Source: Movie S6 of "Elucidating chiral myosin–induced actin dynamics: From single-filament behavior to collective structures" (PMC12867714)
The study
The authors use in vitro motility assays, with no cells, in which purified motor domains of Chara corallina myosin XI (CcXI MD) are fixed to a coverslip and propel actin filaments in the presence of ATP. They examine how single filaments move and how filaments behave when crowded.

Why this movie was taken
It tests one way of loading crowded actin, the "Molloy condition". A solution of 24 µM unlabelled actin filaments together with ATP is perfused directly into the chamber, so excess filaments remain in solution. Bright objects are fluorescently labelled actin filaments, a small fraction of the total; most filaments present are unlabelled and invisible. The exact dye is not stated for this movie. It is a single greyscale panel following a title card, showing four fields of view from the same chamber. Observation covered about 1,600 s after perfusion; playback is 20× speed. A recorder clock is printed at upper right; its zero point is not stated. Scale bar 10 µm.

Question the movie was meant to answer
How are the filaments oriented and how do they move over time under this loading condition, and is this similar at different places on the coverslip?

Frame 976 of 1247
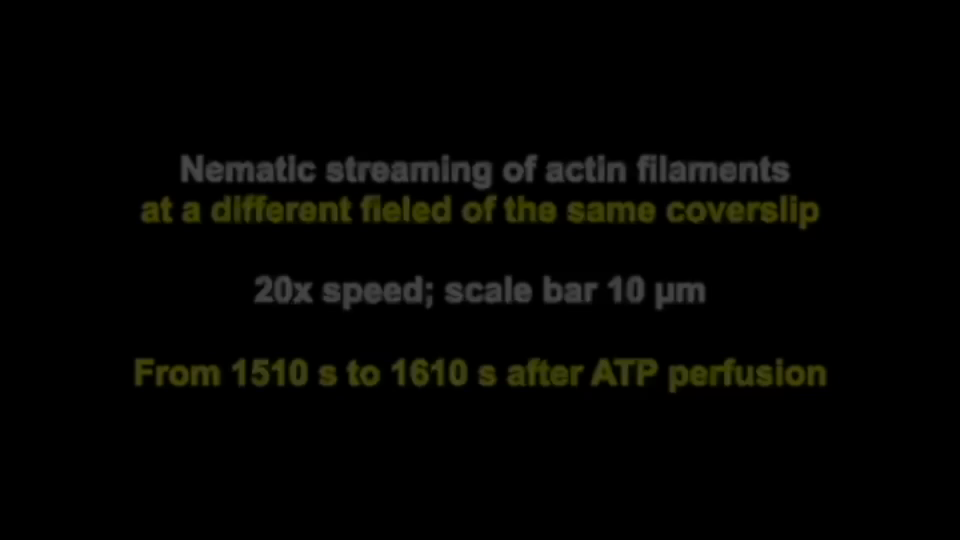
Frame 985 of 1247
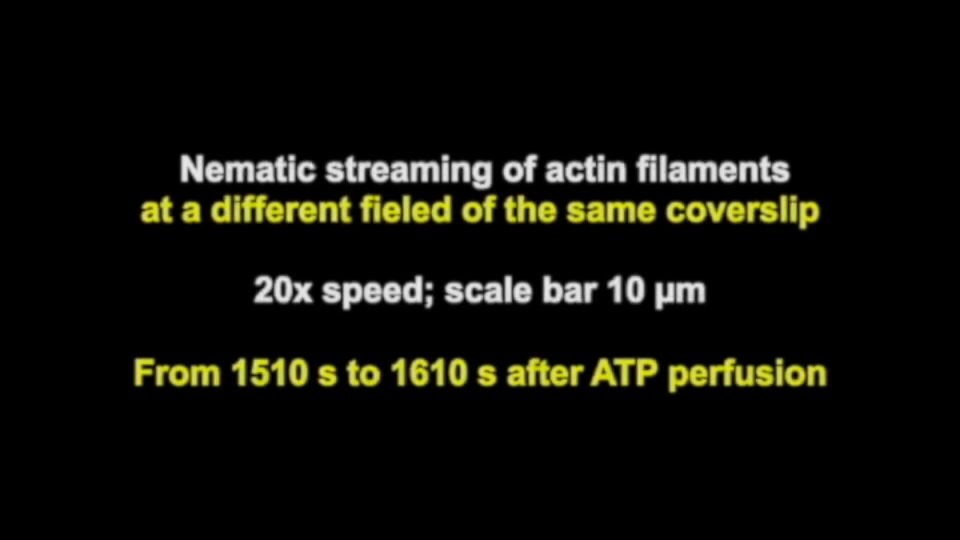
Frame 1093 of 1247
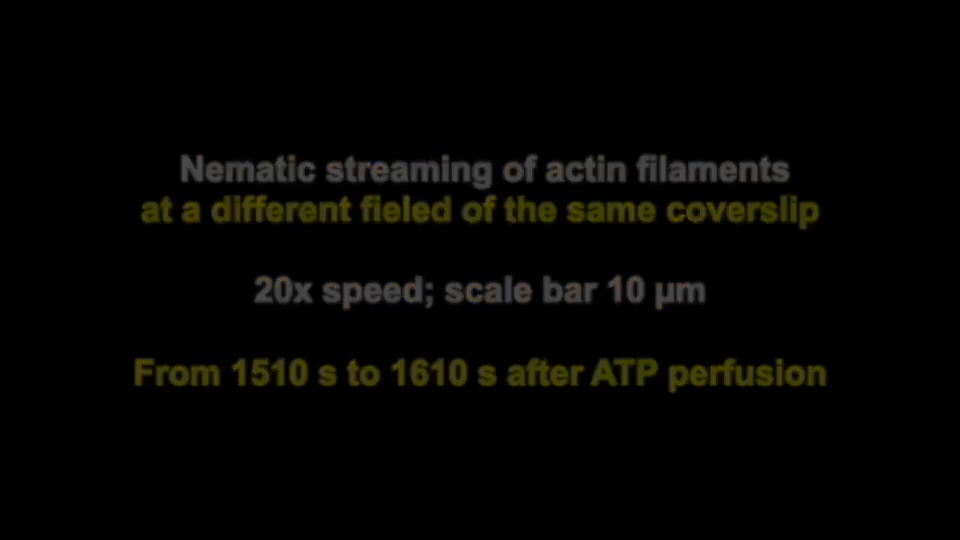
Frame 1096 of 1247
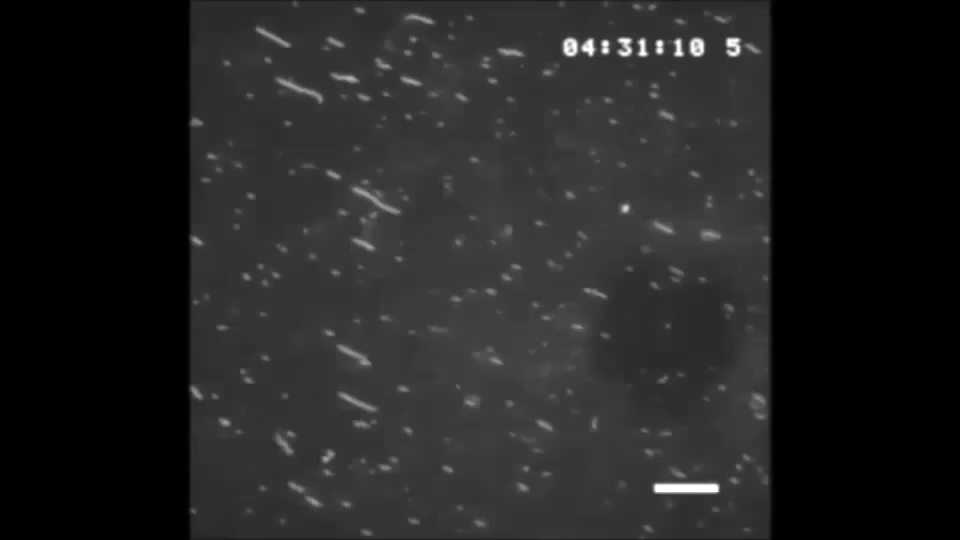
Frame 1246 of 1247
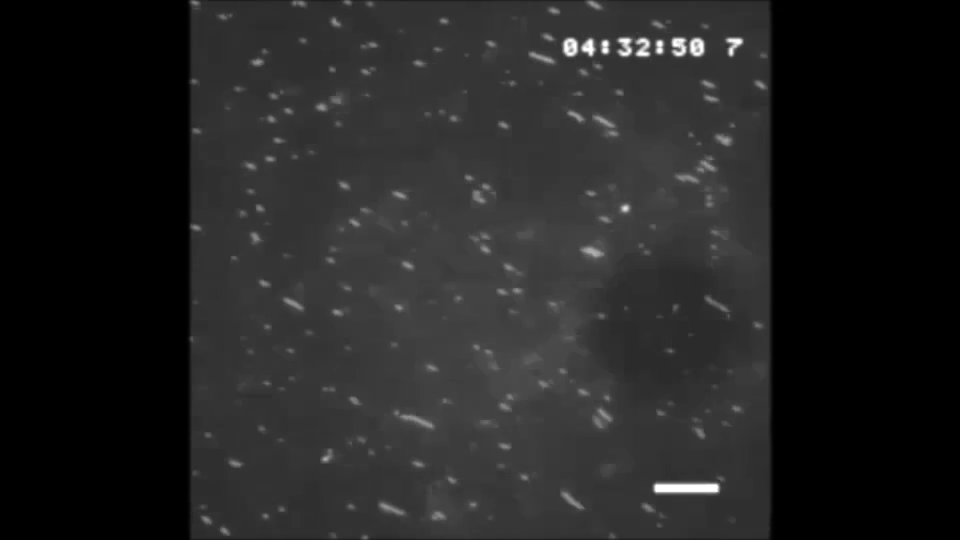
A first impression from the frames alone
Minority filaments are not slower, so head-on neighbours may not be the main brake. Traffic here is about 70:30, so a minority filament should meet more opposing neighbours than a majority filament does. Both groups nevertheless run at nearly the same speed, about 1.9 µm/s, while crowded filaments in every field are slower than the sparse speeds cited in my notes. Inference: friction with oppositely moving neighbours contributes little, and the slowing may come from the mesh above the surface, shared motors, or different assay conditions. Filaments seen sliding past each other in opposite directions in the third field fit weak mutual drag.

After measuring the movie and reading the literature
Actin filaments against traffic keep nearly full speed
In three of three lopsided two-way crowds of motor-driven actin, labelled filaments moving against the majority were at most about 2% slower than those moving with it, but whether oncoming neighbours slow the whole crowd, and why crowds are slower than sparse filaments, was not tested.

What could not be tested comes first. Most actin is invisible, so a labelled filament's real neighbours are unknown; no sparse-filament speed exists for the same chamber; and stops were not scored by direction. One comparison points the other way: in Movie S5 the one-way stream runs at about 3.5 µm/s, near the sparse speed, against 2.3-2.4 in the two-way field.

The question is whether filaments moving against a crowd are braked by it. In field 4 of Movie S6, labelled actin runs along one axis, 29-31% one way and 69-71% the other. If rubbing against oncoming neighbours were an important brake on each filament, the minority should lag.

It lags only by a trace. Track-free statistics give 2.03 against 2.07 µm/s, and linked tracks medians of 2.07 and 2.09 (203 and 486 tracks). A second detector gives a deficit of 1.1 ± 0.7%. In simulated fields of this density an injected 5% slowing was recovered clearly. The first reader's 1.9 µm/s was a little low; the comparison was right.

Two other lopsided crowds, made by the other loading method, agree: 85:15 in S5 (+0.5 ± 1.4%) and 78:22 in S4 (+3.6 ± 1.9%). So 3 of 3 lopsided fields, each from a different coverslip, show no penalty above about 2%. Passing an opposing tracer brought no slowing in 4 of 4 S6 fields. Against this, the minority in S6 field 1 (41%) is 5% slower, which a small unexcluded drift could produce, and in rings 2 of 6 coarse readings have the minority one bin slower.

Dense filaments are slower than sparse ones: 1.5-2.1 µm/s in S6 against 3.41 in S1, perhaps from another preparation. With linear drag and a well-mixed crowd, head-on contact would explain about a tenth or less of that. This is inference. It fails if neighbours sort into same-direction lanes tens of nanometres wide, or if oncoming traffic brakes the whole layer together, as the S5 contrast would suggest. That contrast also differs in place, time and density; the slow S5 field is already 85% one-way, and S6 field 1 is more polar than field 2 yet slower. Later S6 fields are faster but flat within themselves, so time and place cannot be separated.

The paper draws two-way arrows and, in what I read, gives no speeds by direction; its model assigns one speed to all. The nearest paper I opened found little speed cost for microtubules aligned with a passive actin layer. I conclude: observation confirmed; weak pairwise drag likely; the cause of the crowd's slowness untested.

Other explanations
1. Nanoscale lanes hide the drag (about 25%). For: the paper infers about 22 nm filament spacing and lane-preserving tracks in rings; same-direction tracers cluster weakly at 3-6 µm (0.13 vs 0.03 field 1, 0.18 vs 0.01 field 2, 0.07 vs 0.01 field 3, 0.25 vs 0.20 field 4). Against: no strong micron-scale sorting. Pairs closer than about 1.5-3 µm are biased because same-direction neighbours merge on detection, so the relevant scale is untested.
2. Collective drag: oncoming traffic brakes the whole coupled layer equally (about 20%). For: S5 polar stream 3.5 µm/s, near sparse speed, against 2.3-2.4 in the S5 two-way field; S4 polar 2.8 against 2.5; S6 field 4 is the most polar and fastest. Against: the slow S5 field is already 85:15; S6 field 1 is more polar than 2 and 3 yet slowest. Confounded with field, time and local density; not excluded.
3. Time or chamber state sets the speed (within the best explanation). For: later fields faster in S6, S4 and S5. Against: no speed-up within any S6 field over about 100 s.
4. Analysis artefact favouring equality: unlikely; track-free and tracked estimates agree and injected slowing is recovered in simulated field 4.
5. Blocking as stops rather than slowing: slow displacements are 8-17% of pairs (13% in field 4) and include noise and immobile spots; not split by direction. Not excluded.
6. Drift or bulk flow hiding a difference: would have to favour the minority in three separate recordings; unlikely, not measured.

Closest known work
PMC9894751 (opened) is the nearest: microtubules gliding in a passive aligned actin layer; speed depends slightly on alignment, lower when misaligned. Same: an aligned crowd costs a gliding filament little speed. Differs: passive crowd of another filament, and no comparison of with- and against-majority motion in the passages read. Left as new: that comparison in an active two-way actin crowd (3 lopsided fields).
PMC12867714 (source, opened): same movies, no directional speeds found.
PMC7749307 (abstract only): coexisting polar and nematic patterns.
PMC11129142 (abstract only): nematic swarms in gliding assays.
The dense-actin papers by the Molloy and Bausch groups cited in the source were not returned by the searches, so the same comparison may be there.

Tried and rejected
Local regressions: 16 field-by-map slopes, mixed signs; largest raw ones -0.167 ± 0.091 (field 1), +0.096 ± 0.045 (field 3), -0.086 ± 0.037 (field 4); none beyond about 1.6 standard errors after adjustment. Encounter test in 4 of 4 S6 fields: no slowing beside an opposing tracer (+0.055 ± 0.029, -0.007 ± 0.016, +0.035 ± 0.027, -0.007 ± 0.016 µm/s); beside same-direction tracers too few cases (2-11 tracks; field 3 -0.123 ± 0.054). Drift check on a bright spot failed. First S5 nematic speed of 4.23 µm/s was wrong: bar misread as 34 px, corrected to 62 px gives 2.3-2.4. S5 late polar field and last third of S4 polar gave unstable peaks, not used. Warm-up: flat in S6, slight rise in S5 nematic (2.27 to 2.42).

